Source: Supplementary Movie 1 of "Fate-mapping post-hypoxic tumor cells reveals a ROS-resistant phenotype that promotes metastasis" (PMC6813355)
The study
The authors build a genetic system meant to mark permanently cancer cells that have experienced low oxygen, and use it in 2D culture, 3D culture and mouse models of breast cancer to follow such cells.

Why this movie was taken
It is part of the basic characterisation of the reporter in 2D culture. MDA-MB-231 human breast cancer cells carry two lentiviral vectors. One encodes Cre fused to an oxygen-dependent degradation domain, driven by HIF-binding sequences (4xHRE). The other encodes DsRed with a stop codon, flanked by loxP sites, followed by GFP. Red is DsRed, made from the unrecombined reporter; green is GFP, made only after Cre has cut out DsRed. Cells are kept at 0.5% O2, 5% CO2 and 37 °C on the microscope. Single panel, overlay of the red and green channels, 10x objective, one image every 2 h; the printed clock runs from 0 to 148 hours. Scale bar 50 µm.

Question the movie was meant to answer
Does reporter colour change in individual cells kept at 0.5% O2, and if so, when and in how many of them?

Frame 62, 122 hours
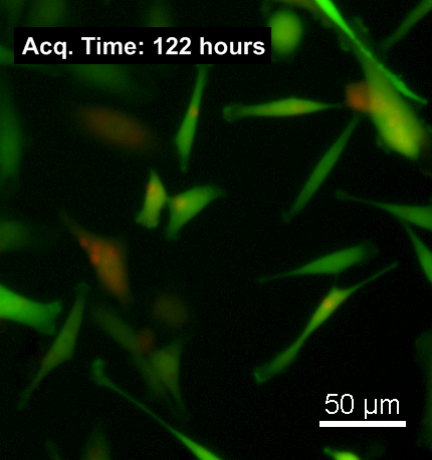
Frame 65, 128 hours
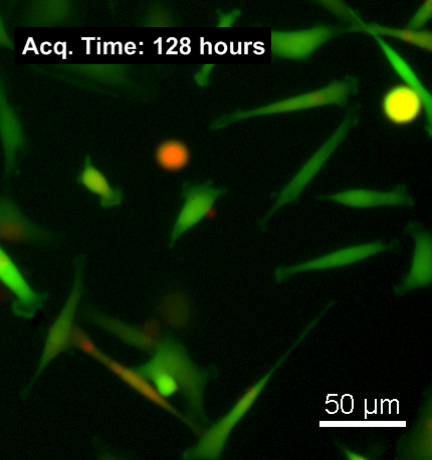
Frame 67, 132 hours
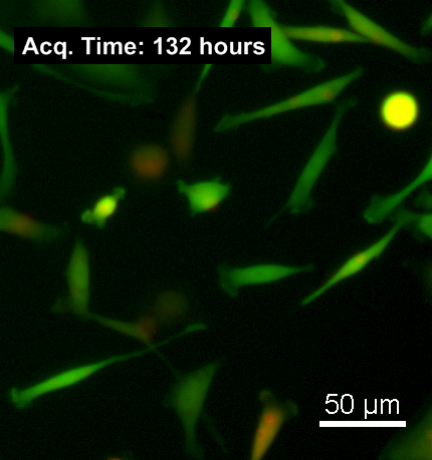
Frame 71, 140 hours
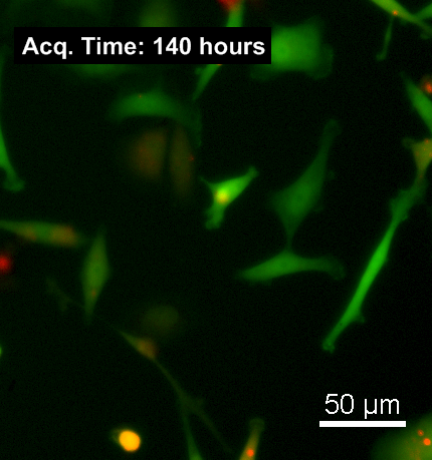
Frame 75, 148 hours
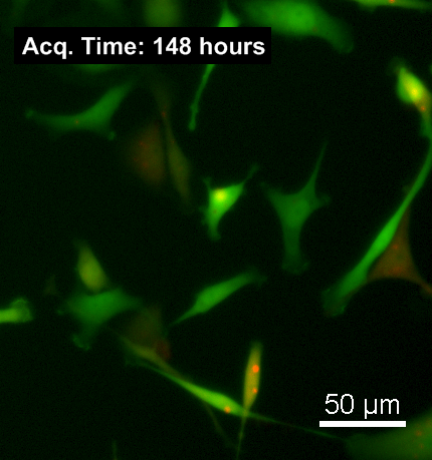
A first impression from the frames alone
A dying recombined cell appears to change from mixed to DsRed-dominant, which could erase its hypoxia mark. Seen: at 134 h the fragmenting cell has a saturated mixed core surrounded by GFP-dominant blebs; at 138-140 h a small DsRed-bright body with little GFP lies nearby against a GFP cell. Established: GFP dims in acid, and red fluorescent proteins can resist lysosomal proteolysis. Inference: soluble GFP leaves in blebs or is quenched while aggregated or lysosomal DsRed remains, so dead hypoxia-experienced cells and their debris would be scored as unswitched. Identity between the sphere and the later body is not proven.

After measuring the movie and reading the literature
Red speck seen near where one cell burst
Near one of two mixed-colour cells seen to burst, a small, mostly red speck with faint green lay two hours later; it may be durable red granules of the dead cell, but the movie cannot prove that, and the other burst left no such speck.

First, what fails. Descent of the red body from the dying cell could not be tested at one frame per 2 h, mechanism could not be tested in two channels, and the one comparable death went against the claim. A red-dominant body followed 1 of 2 bursts of mixed cells.

What is seen. The cell was mixed while alive (R/G 0.66 at 124 h), became a sphere clipped in both channels at 128-132 h and burst at 134 h. By 136 h, one frame earlier than reported, a compact body lay about 16 µm away with R/G 3.1, then 2.5 and 2.8 before leaving the field at 140 h. It is unsaturated and real, with a 4.7 µm core and a dim mixed skirt, and was not at that position at 134 h. It holds at most 7.5% of the sphere's red and 2.3% of its green, both upper bounds. The main event is loss of both colours.

What goes against it. The second burst stayed mixed (R/G 0.99, then 0.83) and faded within 2 h, from peaks R 94, G 85 to R 28, G 41, with no red body. That cell was dimmer and red was then defocused, so a small granule could have been missed, and another cell covered the site by 120 h. In the main case the red plane came into better focus at 136 h, exactly when the body appears, and red is clipped at black; both weaken the green-bleb claim. A red-dominant mixed cell had touched the dying cell at 118-122 h, and other red bodies occur without a visible dying parent. The body is far brighter than the granule seen in the cell before death.

Likeliest reading (about 50%, inference): DsRed granules of this cell outlasted its soluble protein. Such granules are seen in it before death and in living neighbours, and RFP is known to resist lysosomal proteolysis while GFP is degraded (PMC9385206). Chance debris is the main rival (about 35%). Corpse uptake can change a red/green ratio within 2 h, but the body lay outside the neighbour at 136-138 h.

The step to an 'erased mark' does not hold: the cell is dead, and the body is subcellular and keeps some green. The source paper's Fig. 1f skips the event; Supplementary Fig. 1d and a follow-up show DsRed lingering in switched cells. The other movies cannot test it.

Verdict: a real red speck of plausible but unproven origin, probably ordinary DsRed persistence.

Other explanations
1. Debris or a small cell from elsewhere, by chance (about 35%). For: other red-dominant bodies occur with no visible dying parent: one at the left edge at 140-144 h (R/G over 400), one at the top edge from 136 h. A red-dominant mixed cell (R/G 1.7-1.9) approached and touched the dying cell at 118-122 h. Against: no free red-dominant body was found in the upper right at 128-132 h beyond the rim of the sphere, with red defocused; only 3-7 such regions exist in the whole field per frame at 132-140 h.
2. Debris taken up by or stuck to the neighbouring GFP cell, with GFP lost in acid (about 10% as main cause). For: the body stays beside that cell for 4 h; a red body travels on or in another GFP cell from about 104 h for more than 24 h. Against: the body lies outside the neighbour's green outline at 136 and 138 h.
3. Display or focus artefact alone (about 5%). For: saturation before, sharper red focus after. Against: an unsaturated, moving object in three frames with R/G 2.5-3.1.

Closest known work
NEAREST, opened: PMC9385206: GFP is degraded in lysosomes while RFP resists and builds up there under basal conditions (citing Katayama 2008, not opened). Same: red-dominant residue. Differs: mRFP in living cells, no death. Left as new: one possible example beside a dead cell of a DsRed-to-GFP hypoxia reporter, descent unproven.
PMC7612538 (opened): engulfed corpses change ratio within 2 h as GFP is quenched and a red sensor rises in acid. Differs: engineered red pH sensor, macrophages.
PMC8449249 (opened): same reporter system; DsRed not fully degraded in double-positive cells. Differs: living tumour cells.
PMC8583122 (opened): same system under chemotherapy; keyword passages show no reporter change on death.
PMC7406318 (opened): another hypoxia lineage tracer, with a live/dead dye in flow.
PMC10987646 (title and opening only): membrane rupture during ferroptosis releases cell contents.

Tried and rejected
Registration by phase correlation returned exact zeros because it locked on the fixed scale bar; not evidence of no drift. A yellow rounded cell at left, 134-136 h, looked like a third death with a red body at 140 h, but an elongated yellow cell follows at 138 h and the red body enters at the edge 60 px away; not counted. An early claim that the second burst lost 98% of both colours was dropped: that sum depends on the threshold (24 px left), so peaks are given instead. Regional R/G of other cells rises from about 0.4 to 1.06 between 132 and 142 h; cells move in and out, so it was not read as a global change, but a display or focus contribution is not excluded. One call-34 hit at 134 h lay inside the saturated core and was ignored.

